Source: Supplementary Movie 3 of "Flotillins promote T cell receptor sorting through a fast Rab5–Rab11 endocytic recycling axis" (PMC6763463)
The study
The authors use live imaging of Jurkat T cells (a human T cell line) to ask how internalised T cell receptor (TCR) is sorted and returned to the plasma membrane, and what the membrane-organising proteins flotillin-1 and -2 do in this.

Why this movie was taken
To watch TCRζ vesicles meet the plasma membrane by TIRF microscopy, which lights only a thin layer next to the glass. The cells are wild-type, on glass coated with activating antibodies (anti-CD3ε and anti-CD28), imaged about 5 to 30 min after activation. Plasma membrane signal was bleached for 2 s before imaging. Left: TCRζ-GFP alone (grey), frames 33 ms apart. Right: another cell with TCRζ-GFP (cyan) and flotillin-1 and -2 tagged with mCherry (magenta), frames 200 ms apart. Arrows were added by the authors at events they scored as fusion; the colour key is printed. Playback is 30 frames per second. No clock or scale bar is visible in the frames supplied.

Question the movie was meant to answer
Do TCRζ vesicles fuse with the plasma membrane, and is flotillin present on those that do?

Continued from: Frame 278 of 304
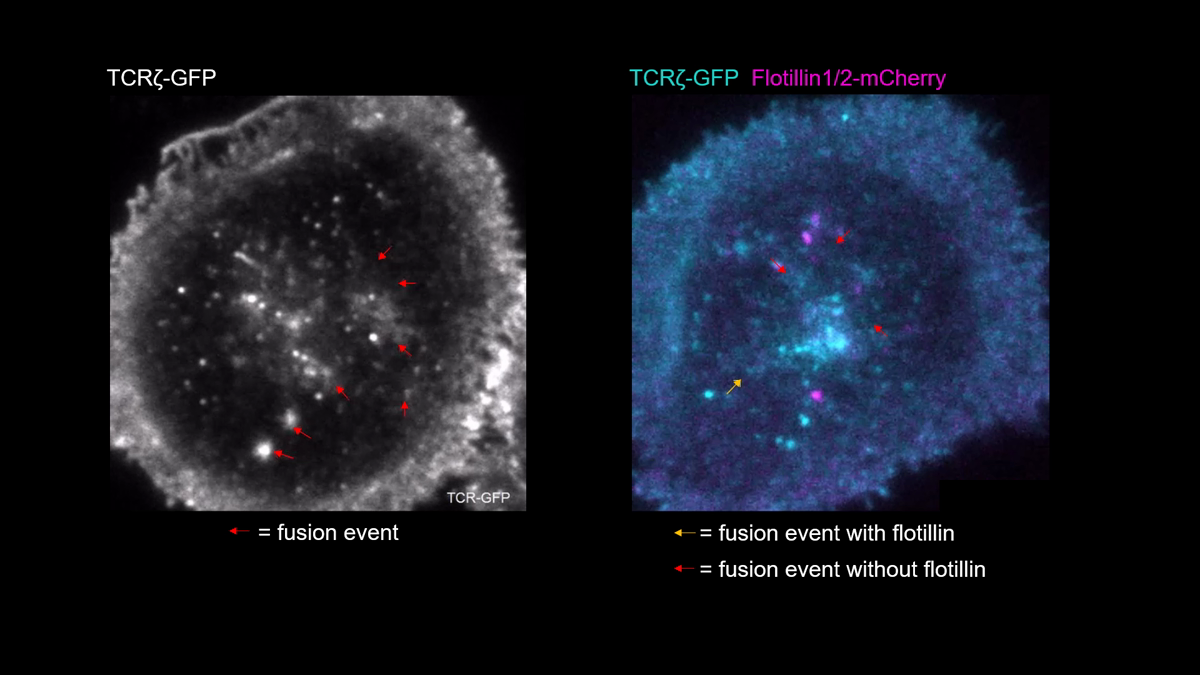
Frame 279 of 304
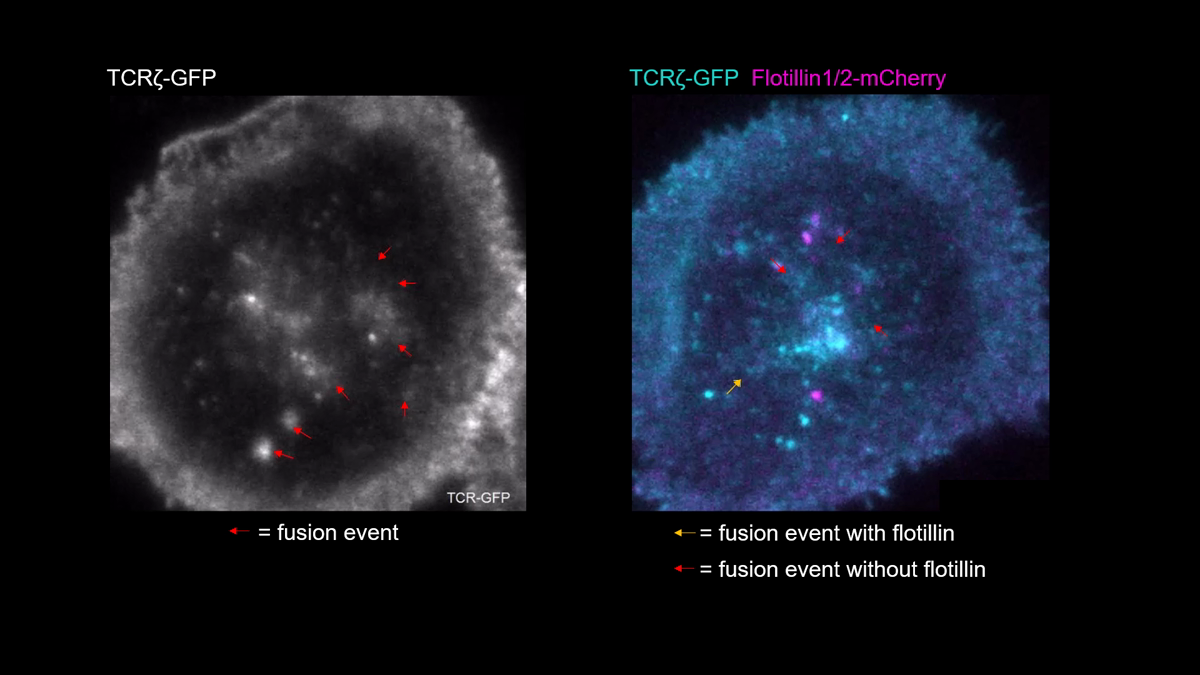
The lower left-hand carriers are probably still passing TCRζ into the contact membrane, but about 33 ms shows little new release. At the lowest arrow the carrier's core is weaker within its broad halo, and its neighbour is now a smooth, coreless cloud. Both fit continued emptying through a fusion pore. For a membrane protein diffusing at a typical rate, roughly 0.1 µm²/s, receptor should spread only about 0.1–0.2 µm in this time.

Almost every other vesicle, the thin tubule and the ruffled edge also soften or dim together, mostly without moving. Mass fusion or retreat is unlikely: the vesicles gain no individual haloes, and ruffles would not remodel this fast. A focus change or frame blending is more likely, so part of the apparent core loss may not be biological. The vesicle beside the right-hand endosomal cluster also dims but stays compact, so it still looks unfused.

The right cell is still held on one image.

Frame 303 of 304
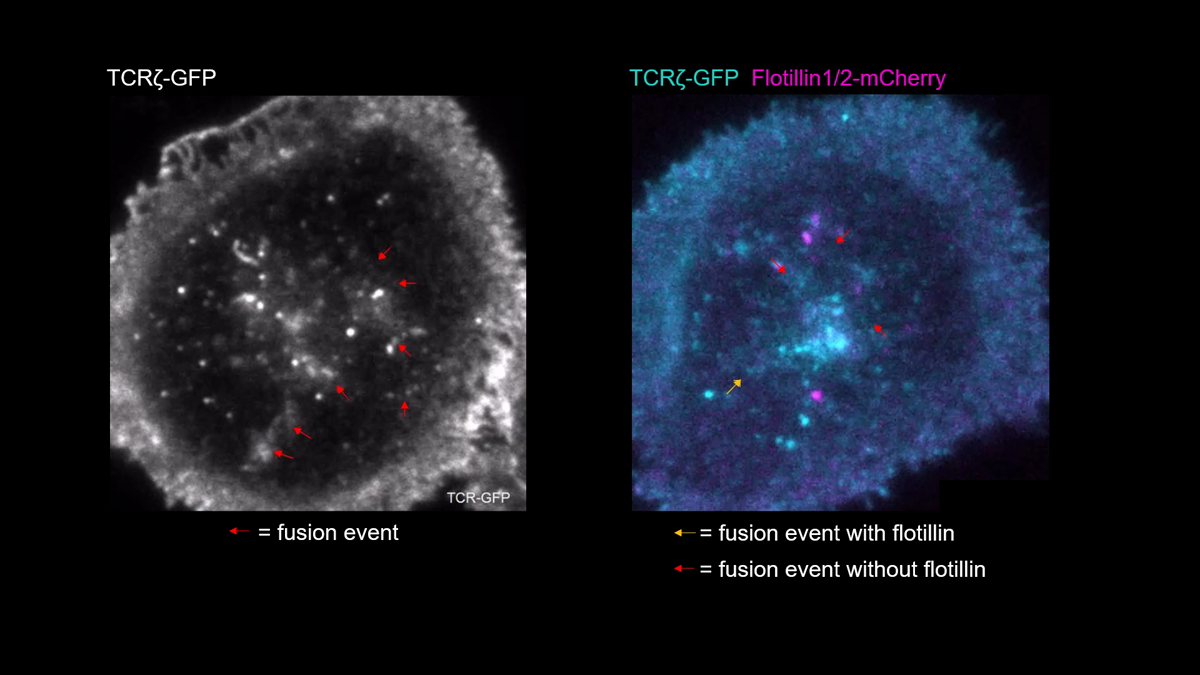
The left cell finishes unloading its last pair of carriers. The other vesicles and tubule return to sharp focus at once, so the softening was mostly an imaging effect. The upper carrier of the pair stays a patchy, coreless TCRζ cloud, confirming that it had emptied. The lower one regains only part of its bright core. Over the next 0.7 s or so that core fades to the level of its surroundings, while its halo becomes an irregular haze reaching toward its neighbour's thinning cloud. Lingering haze fits receptor diffusing sideways after fusion better than retreat, and the slower release may reflect a narrow pore or a larger, tubular carrier.

Meanwhile, the vesicle beside the right-hand cluster moves inward and then settles without spreading. Another carrier lights up at the cluster's upper edge and one more arrives at the third arrow; both stay compact, so resupply continues at places that have already released receptor. The thin tubule grows outward, nearly doubling its length and bending sharply on the way, probably as a motor draws its tip along a microtubule.

The right cell is still held, so its single flotillin-positive event with visible spread remains the main candidate.

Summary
Activated Jurkat cells move TCRζ carriers to the contact membrane. Some remain compact, others leave the TIRF layer, and some release receptor as a spreading cloud. In the left cell (about 10 s of recording), releases begin one after another at the three upper right-hand arrows between about 0.6 and 1.1 s, then almost together at the two lower right-hand arrows at about 5.2 s. New carriers reach the two lowest arrows by about 7.2 s, wait, begin to release together at about 8.9 s and are largely empty by 10 s. Of the endosomal clusters, which change shape meanwhile, the right-hand one disperses slowly into a broad haze, probably an unmarked release. A thin TCRζ tubule grows near the end, probably along a microtubule.

The right cell is sampled more slowly. TCRζ carriers without visible flotillin disperse within the first 15 s or so, and one carrying both proteins probably delivers at about 20 s. Its central compartment then remodels until about 40 s, when its recording stops and is held on one image (from frame 204). The movie thus fits local, repeated receptor delivery from a mobile endosomal pool, though it does not show where this receptor came from.

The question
The movie answers partly. TCRζ vesicles very probably fuse: in the left cell, carriers flash and become sideways-spreading clouds by frames 37, 75 and 190, and again across frames 267–303. In one case, shortly before frame 267, the core is lost while total local signal barely changes, which retreat cannot easily explain. Flotillin is not visible on most scored carriers in the right cell; the clearest spread without it occurs by frame 75. One flotillin-bearing carrier, leading up to frame 113, loses flotillin first and about 2 s later its TCRζ core, leaving a wider haze. Flotillin-positive fusion is therefore probable but rests on one event at 200 ms sampling. Two cells and author-selected sites cannot give a frequency, and flotillin below detection cannot be excluded. Nor does the movie test whether flotillin is needed. Other work found that Jurkat cells lacking flotillins internalise TCR normally but need flotillins to recycle it (PMC5913236). The authors' companion movie also marks TCRζ fusions in flotillin-knockout cells, so a role in sorting before fusion is plausible.

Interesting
1. Neighbouring carriers release close together in time: within about 0.1 s at the two lower right-hand arrows, and within about 0.07 s at the two lowest. Compact neighbours of the first pair do not change, so focus does not explain it. This could mean local fusion hot spots or a shared trigger, such as a calcium rise. Confidence is low, with few events. Mapping all fusions against chance, with calcium, microtubules and exocyst labelled, would test it.

2. Release speed varies: the vesicle at the second arrow loses its core within about 0.15 s, several others take about 0.5 s, and the last about 1 s. Pore size or carrier shape may differ; in neurons, some receptor carriers release in steps by closing and reopening their pore (PMC4217495). Confidence is moderate for the variation, low for the cause. A pH-sensitive tag on the lumenal side of the receptor, imaged faster, would separate pore opening from receptor escape.

3. Bright flotillin structures with little TCRζ move partly separately from receptor (frames 1, 113 and 190), and the one dual carrier loses flotillin before its receptor disperses. Flotillin may act in a sorting compartment that receptor leaves before delivery. Confidence is moderate for the separation, low for the role, since tagged flotillin may be overexpressed. Endogenous tagging with Rab5 and Rab11 markers, plus fusion counts in flotillin-knockout cells, would test it.

